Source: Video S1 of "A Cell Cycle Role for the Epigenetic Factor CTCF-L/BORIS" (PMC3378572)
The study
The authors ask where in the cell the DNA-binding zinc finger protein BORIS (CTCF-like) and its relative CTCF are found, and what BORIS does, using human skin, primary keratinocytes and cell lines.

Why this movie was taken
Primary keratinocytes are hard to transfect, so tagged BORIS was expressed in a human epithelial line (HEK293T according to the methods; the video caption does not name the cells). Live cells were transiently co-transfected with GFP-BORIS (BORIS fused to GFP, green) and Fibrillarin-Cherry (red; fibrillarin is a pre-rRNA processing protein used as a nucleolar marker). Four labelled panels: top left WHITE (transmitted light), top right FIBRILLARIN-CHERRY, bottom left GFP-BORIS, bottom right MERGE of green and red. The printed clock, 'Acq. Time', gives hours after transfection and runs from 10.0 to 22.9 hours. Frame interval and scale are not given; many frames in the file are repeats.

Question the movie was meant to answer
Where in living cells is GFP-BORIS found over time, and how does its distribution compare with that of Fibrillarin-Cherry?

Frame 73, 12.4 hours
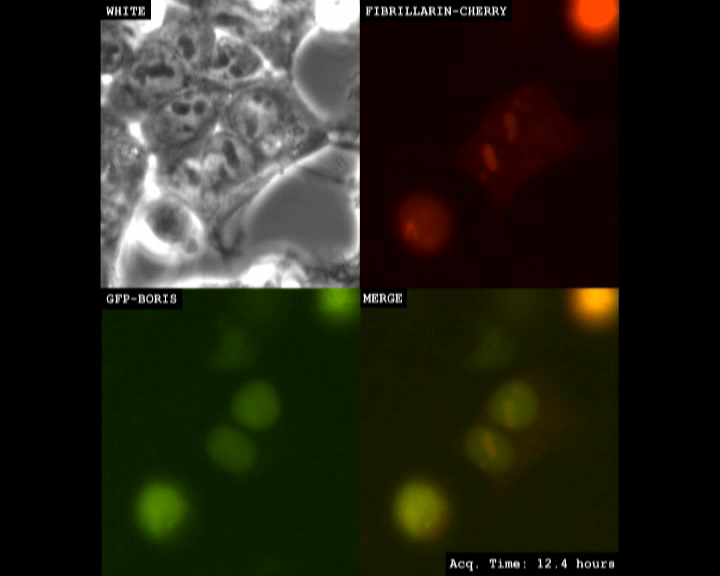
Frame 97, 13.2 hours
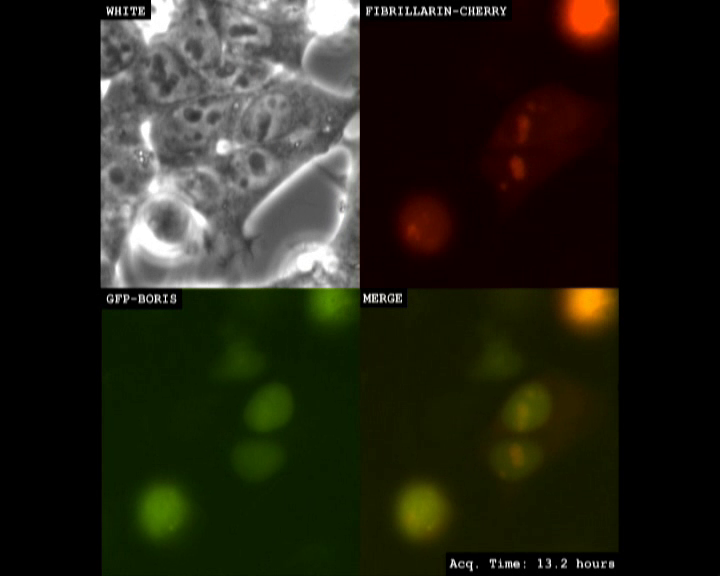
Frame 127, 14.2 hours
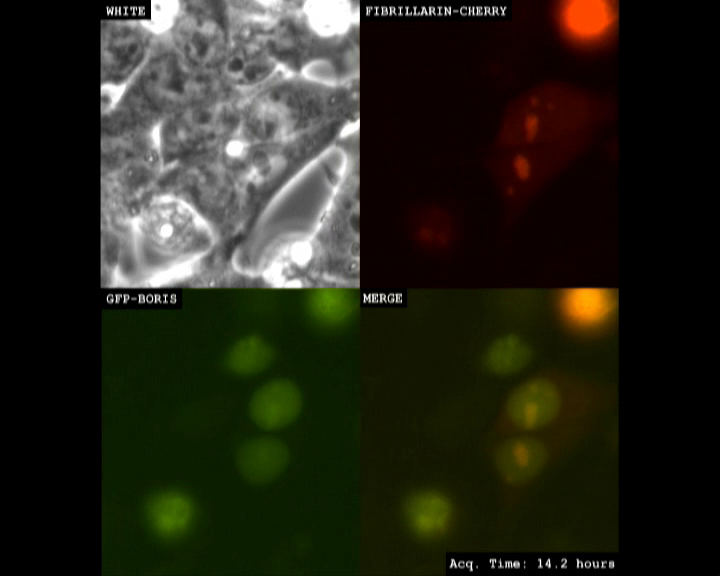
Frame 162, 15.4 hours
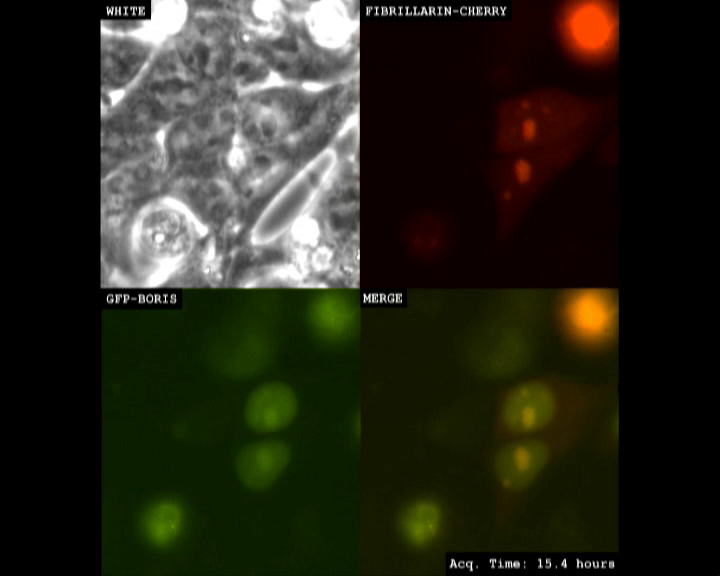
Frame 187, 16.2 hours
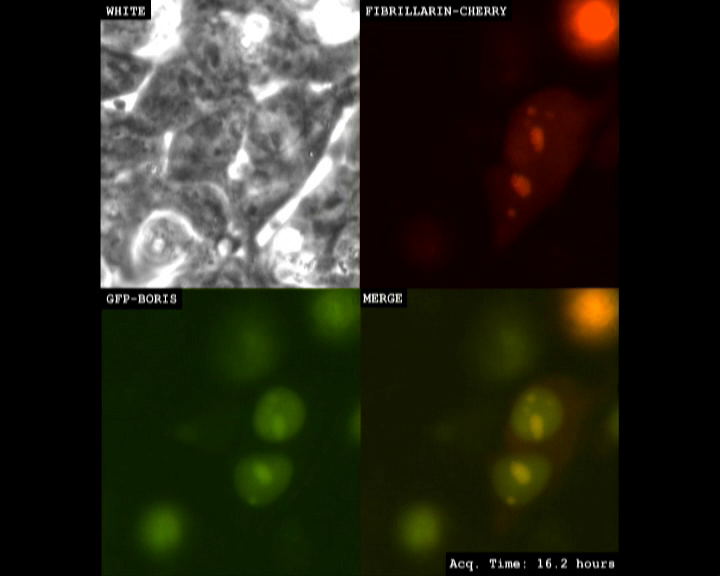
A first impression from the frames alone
Sudden cell collapse acts like a natural extraction: diffuse fibrillarin disappears, BORIS stays and nucleolar patches become visible. Seen: between 13.5 and 13.7 h the thick, bright-haloed cell becomes a granular remnant. Diffuse Cherry drops sharply, while GFP-BORIS dims less and becomes patchy, with a bright patch over the residual Cherry foci. This nucleus showed no clear nucleolar BORIS before. Inference: membrane failure let soluble protein leak out and exposed a bound BORIS fraction. If so, some nucleolar BORIS may exist early but be masked by an abundant nucleoplasmic pool, and the late onset in living cells would partly reflect contrast and not first arrival. Redistribution caused by death is an alternative.

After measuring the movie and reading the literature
A dying cell loses fibrillarin faster than BORIS
When one cell suddenly collapses, about 60% of its red nucleolar marker but only about 27% of its green BORIS signal disappears within one frame step, and a green patch shows up on one of two remaining red spots; this looks like ordinary leakage from a dead cell plus rearrangement, and does not show that BORIS was hidden there earlier.

What cannot be tested comes first: there is no membrane dye, no GFP or GFP-CTCF control in a dying cell, no early extraction, no other movie and one event in one measurable cell. The cause is inferred.

The observation itself holds. The brightest non-saturated BORIS expresser rounds up over about two hours, then in one roughly ten-minute step loses its phase halo and becomes a granular remnant. Cherry falls to 40% and GFP to 73%, while other steps of the cell stay within a few percent and neighbours do not change. The nuclear core alone behaves the same (x0.42 and x0.74), also after a bleed correction. Leakage through a failed membrane is the ordinary reading.

The patch is also real. Green at the main Cherry focus was at the nuclear average before and is raised in 13 of 13 times after; fine structure of red and green then matches better than any rotated copy in four of four frames, and in none of five before.

Its meaning is open. Green marks one of two residual foci, GFP also forms a rim, the nucleus shrinks, and the patch lies on a new phase-bright sphere whereas living nucleoli are mostly phase-dark. This is a reorganised dead nucleus, not a cleanly extracted one. Focus excess rises from about 1 to 9 units; removing a uniform pool cannot do that, although removing a nucleolus-excluded pool could.

Was nucleolar BORIS there early? Band-pass values in the flat, sharp period say no (z -0.18 to -0.81 in five of five times). A cruder annulus measure gives a modest excess at 10.8-11.1 h (87-92nd percentile), and both living neighbours show small early excesses too, so a weak early fraction is not excluded. At 13.6 h, before the collapse, one of two intact neighbours already shows nucleolar green at a similar level, the other not until about 14 h. The patch may be an onset due then, blurred by rounding.

The paper prints this cell dimming in Fig. 3J without comment. The nearest paper, PMC3139640, already reports progressive nucleolar build-up of GFP-BORIS in live HEK293T cells; release of cytosolic and nuclear proteins on membrane rupture is known. What remains new is one anecdote, worth an extraction or FRAP control, with a bit under one chance in five that the masked-pool reading is right.

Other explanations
1. Unmasking of bound nucleolar BORIS by loss of a soluble pool (first reader), about 0.25. For: simultaneous; green at the focus is kept slightly better (79 to 65, x0.82) than the nuclear median (73 to 52, x0.71); annulus excess of 8-10 units at 10.8-11.1 h, and similar in the 'low' and 'up' neighbours (0.10-0.16), although clefts and nuclear thickness give broad nulls there. Isolated early frames of 'low' also reach z 1.6-2.0 (frames 53, 58) where a phase-bright sphere lies near. Against: focus excess rises from about 1 to 9 units in absolute terms, which loss of a uniform pool cannot do; it needs a pool excluded from the nucleolus, or movement. In the flat, sharply imaged period the band-pass z at the focus is -0.18 to -0.81 in 5 of 5 times and the correlation is no better than rotated images.
2. Flattening/refocus alone, about 0.1 as sole cause, probably contributory. For: rounding roughly halved green contrast and cut red contrast by a third before the collapse; frame 139 shows focus matters. Against: cannot remove 60% of total Cherry; red focus excess falls (28.8 to 23.3) while green rises.
3. Bleed-through, bleaching, gain: below 0.03 for the step and the early patch. Unknown display gamma could change the exact fractions, not the order.
4. Lensing by the sphere, about 0.05: in living cells phase-bright spheres give green z -1.0 to +1.2, no consistent rise.

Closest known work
Nearest opened: PMC3139640 (passages read). GFP-BORIS accumulates progressively in nucleoli of live HEK293T cells, 71.3% of transfected cells, GFP-CTCF does not. Same protein, cells and late build-up; the passages read mention no dying cell or extraction. What is left as new is one anecdote: unequal loss of GFP-BORIS and Fibrillarin-Cherry in one collapsing cell. PMC10987646 (passages read): cytosolic and nuclear proteins are released on membrane rupture in ferroptosis; same kind of event, other proteins. PMC6294780 (passages read): late nuclear rounding and condensation in lytic death. PMC4219345 (passages read): BORIS enriched in nucleoli, bound to RNA and polysomes; no live leakage test. PMC3418201 (opened): no match for FRAP, nucleolus, mobility or residence. Searches on masking pools and on leakage from dying cells: titles and abstracts only, no BORIS case seen.

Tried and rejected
Bleaching, gain, scaling and saturation; bleed-through both ways; loss of cytoplasm only (nuclear core falls too); chance overlap (rotation/mirror null); pure blur (sigma 3.5 blur of post-collapse frames leaves relative green contrast of about 0.16-0.17); lensing. The top-right rounded cell as a second case: partly saturated, out of focus, no usable step. Discarded: the 'top' track in checks, which slid onto 'up', and the 'low' track from about frame 202, which shrank. The green cleft makes annulus nulls broad, so annulus and band-pass results are both reported and they disagree mildly at 10.8-11.1 h.

